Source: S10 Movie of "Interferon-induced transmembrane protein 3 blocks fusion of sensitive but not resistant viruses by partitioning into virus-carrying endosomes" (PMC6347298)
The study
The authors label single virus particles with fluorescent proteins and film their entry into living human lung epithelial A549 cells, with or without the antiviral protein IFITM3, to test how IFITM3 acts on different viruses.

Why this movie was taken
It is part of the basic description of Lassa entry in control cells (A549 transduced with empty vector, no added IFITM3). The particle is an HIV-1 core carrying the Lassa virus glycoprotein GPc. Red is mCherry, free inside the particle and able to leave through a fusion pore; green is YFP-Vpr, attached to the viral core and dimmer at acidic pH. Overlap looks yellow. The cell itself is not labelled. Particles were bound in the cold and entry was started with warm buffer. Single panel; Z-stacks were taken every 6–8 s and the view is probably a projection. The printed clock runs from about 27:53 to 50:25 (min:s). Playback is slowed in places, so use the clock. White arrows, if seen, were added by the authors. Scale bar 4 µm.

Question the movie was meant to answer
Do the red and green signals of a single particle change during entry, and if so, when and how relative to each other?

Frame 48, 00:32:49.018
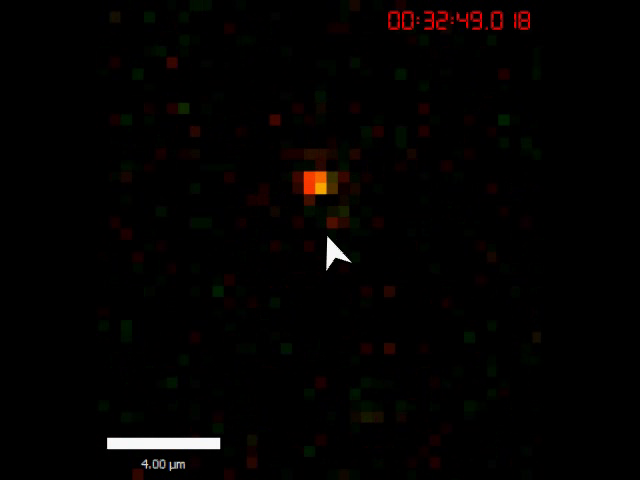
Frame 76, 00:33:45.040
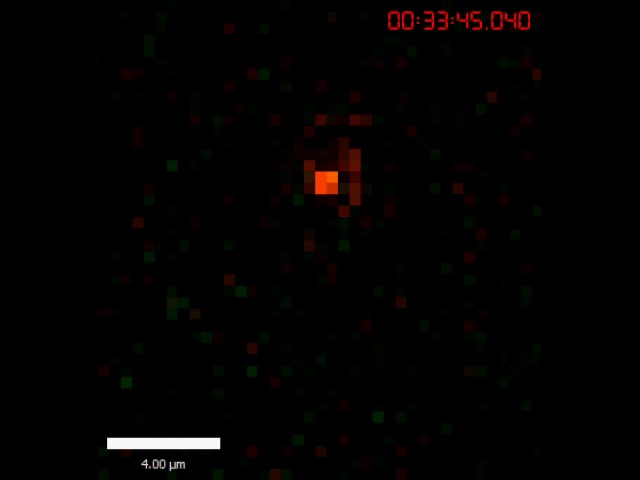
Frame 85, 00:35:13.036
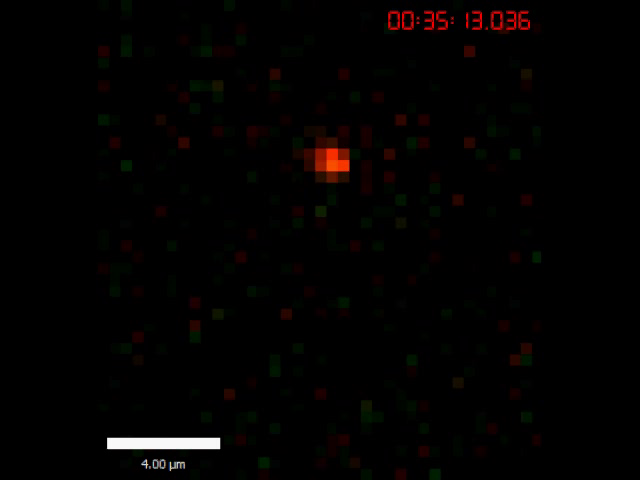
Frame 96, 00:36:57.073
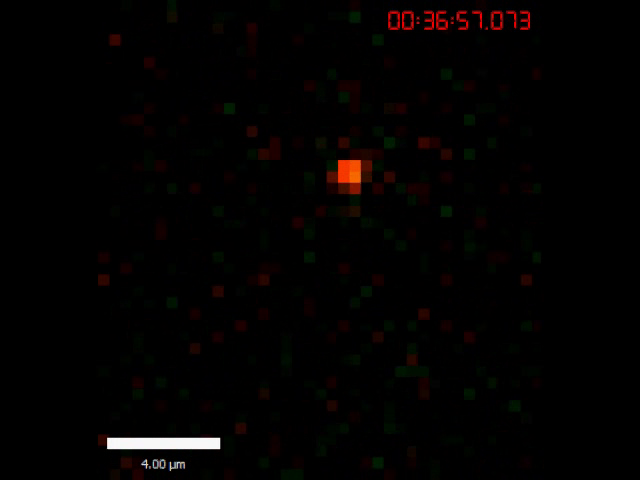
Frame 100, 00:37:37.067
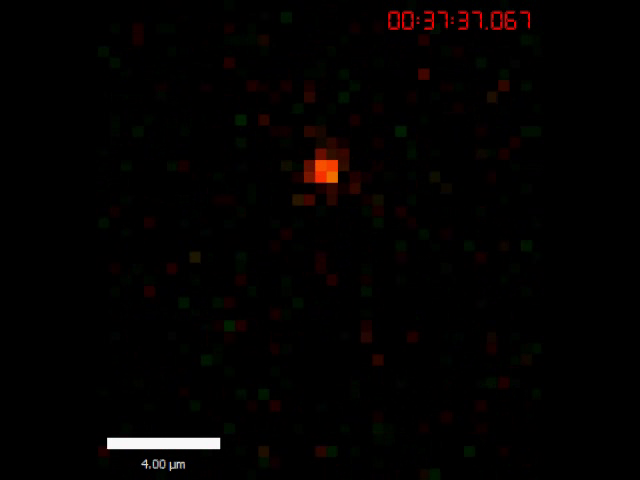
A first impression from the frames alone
The acidified virion waits about eleven minutes before releasing its content. The frames show YFP-Vpr near its floor from about 32:57 while mCherry stays compact until 44:17; both then change within one 8 s interval. Dimming reverses at mCherry loss, so the plateau was probably an acidic interior behind an envelope that leaked protons but not protein. A proton-permeable virion that keeps its protein and can still fuse is more than the background explains. Low internal pH was not quickly sufficient for a large pore, so a later step may limit entry (guess: LAMP1 encounter, further pH drop, suitable lipid, or a stalled small pore or hemifusion). One particle cannot show that the wait is typical.

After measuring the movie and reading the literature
Acidified Lassa-coated particle waits eleven minutes before fusing
One virus-like particle carrying the Lassa entry protein turned acidic inside, kept its contents for about eleven more minutes and then released them within one eight-second interval; the source paper already reports and plots this delay, and later papers have studied its cause.

Not tested, first: this movie has no endosome label, pH calibration or drug, so it cannot show why the particle became leaky or what it waited for.

What is seen is sound. One particle wearing the Lassa glycoprotein dimmed in core-bound YFP by about 80% between roughly 28.5 and 33.2 min while its free mCherry fell little. For the next 11.3 min, 74 stacks, YFP stayed low, drifting slightly down, and mCherry stayed compact. Between 44:17 and 44:25 mCherry vanished and YFP returned to above its starting level. Bleaching or defocus cannot do that.

The order repeats in 3 of 3 Lassa movies: S11 waited about 32 min and S12 about 6 to 10 min, depending on where dimming is timed. It is absent in 0 of 2 influenza examples, that is, neither shows a low-YFP wait (S4 measured, S9 by eye), though YFP in S4 did sag by about 15% before fusion and rebound. All five are chosen examples.

The interpretation, that protons cross the viral envelope before protein does and a later step delays fusion, fits. One guess does not: a small pore stalled open to the cytosol should raise YFP, as S11 briefly shows one stack before mCherry is gone; here YFP stayed low to the last stack. Hemifusion, LAMP1, a late-endosome lipid or a further pH drop remain open. Evidence also runs against two stronger claims. This particle dimmed slowly, and later work ascribes slow dimming to baseline permeability, so the glycoprotein's part in its leak is unproven. And about 38 of about 90 points in Fig 5G lie below 5 min by my count, so a long wait is common but not general.

None of this is new. Fig 5B-C is this very particle; the text gives about 10 min of dimming before fusion, a mean lag of 14.1 min, calls the event stochastic and suggests LAMP1. Later papers did most of the proposed tests: human LAMP1 cuts the lag from about 18 to 8 min in DF-1 cells, interior dimming trails endosome acidification by 0.8 min and fast dimming marks fusing particles, and the lipid BMP promotes later pore steps.

The one loose end is the mismatch between the Fig 5F histogram (about 52 events, few short lags) and Fig 5G. It is a question about a plot, counted by eye, not a finding from this movie.

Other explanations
1. Passive proton leak plus gradual endosome acidification, the glycoprotein acting only at fusion. For: slow dimming here; slow dimming is the main type in control particles. Against: about 80% of fusing Lassa particles dim fast and ST-193 reduces fast dimming. Not separable in this single uncalibrated particle. About 18%.
2. Stalled small pore to the cytosol during the wait (one of the first reader's guesses). Against: it should re-neutralise the virion and raise YFP before mCherry leaves. In S11 YFP was 139 at 46:00 while mCherry was still 87, one stack before mCherry was gone, and PMC9410554 describes that order. In S10 YFP is low until the last stack. A pore shorter-lived than about 8 s is not excluded. About 3%.
3. Virion lysis or mCherry degradation in a lysosome. Against: YFP is re-neutralised in the same interval. About 2%.
4. Bleaching or defocus of YFP. Against: recovery above the starting level in one interval while mCherry barely changed during dimming. Under 1%.
5. Swap of two particles. Against: one isolated spot, which moved about 6-7 display pixels across the switch, less than one recorded pixel. About 1%.
Hemifusion during the wait is a version of the late step, not a rival; it is neither shown nor excluded.

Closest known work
PMC6347298 (source; relevant passages and figures opened): same particle, same lag, same interpretation, including the LAMP1 suggestion. Nothing in the finding is left as new.
PMC9410554 (opened, passages read): same assay; lag from YFP quenching to small-pore formation about 18 min without and 8 min with human LAMP1; separates small pore (YFP recovery) from dilation (mCherry loss). Differs: DF-1 cells. It runs the first reader's main proposed test.
PMC10406333 (opened, passages read): ties the proton leak to GPc refolding, times dimming 0.8 min after lumen acidification, tests ST-193 and mutants, and suggests leaky virions then travel to late compartments. Differs: many particles with glycoprotein-free controls.
PMC8448326 (opened, passages read): BMP promotes pore formation and growth after hemifusion, mainly cell-cell fusion.
PMC3295812 (opened, passages read): influenza interior acidification through M2 generally precedes pore formation but is not required; in vitro, other virus.
PMC5750398 (not opened; abstract opening only): LAMP1 promotes Lassa fusion in less acidic endosomes.

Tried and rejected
Transient YFP recovery in the wait (flickering pore): one unsustained 3.1 SD stack in 74; the same measurement finds the true recovery at 31 SD. mCherry spreading during the wait: none. Sharp step at 32:57: not supported, a sigmoid fits best. Dimming speed as predictor of wait: not supported by 3 particles. S4 frames before 56: the tracker jumped between two spots, including a redder, low-YFP neighbour whose fate I did not follow, so only the authors' fusing particle (frames 56 on) is counted. S9: other particles nearby and a blue cell background, so it was judged by eye and from Fig 4E, not tracked. S12 after about frame 177 is background and unused.

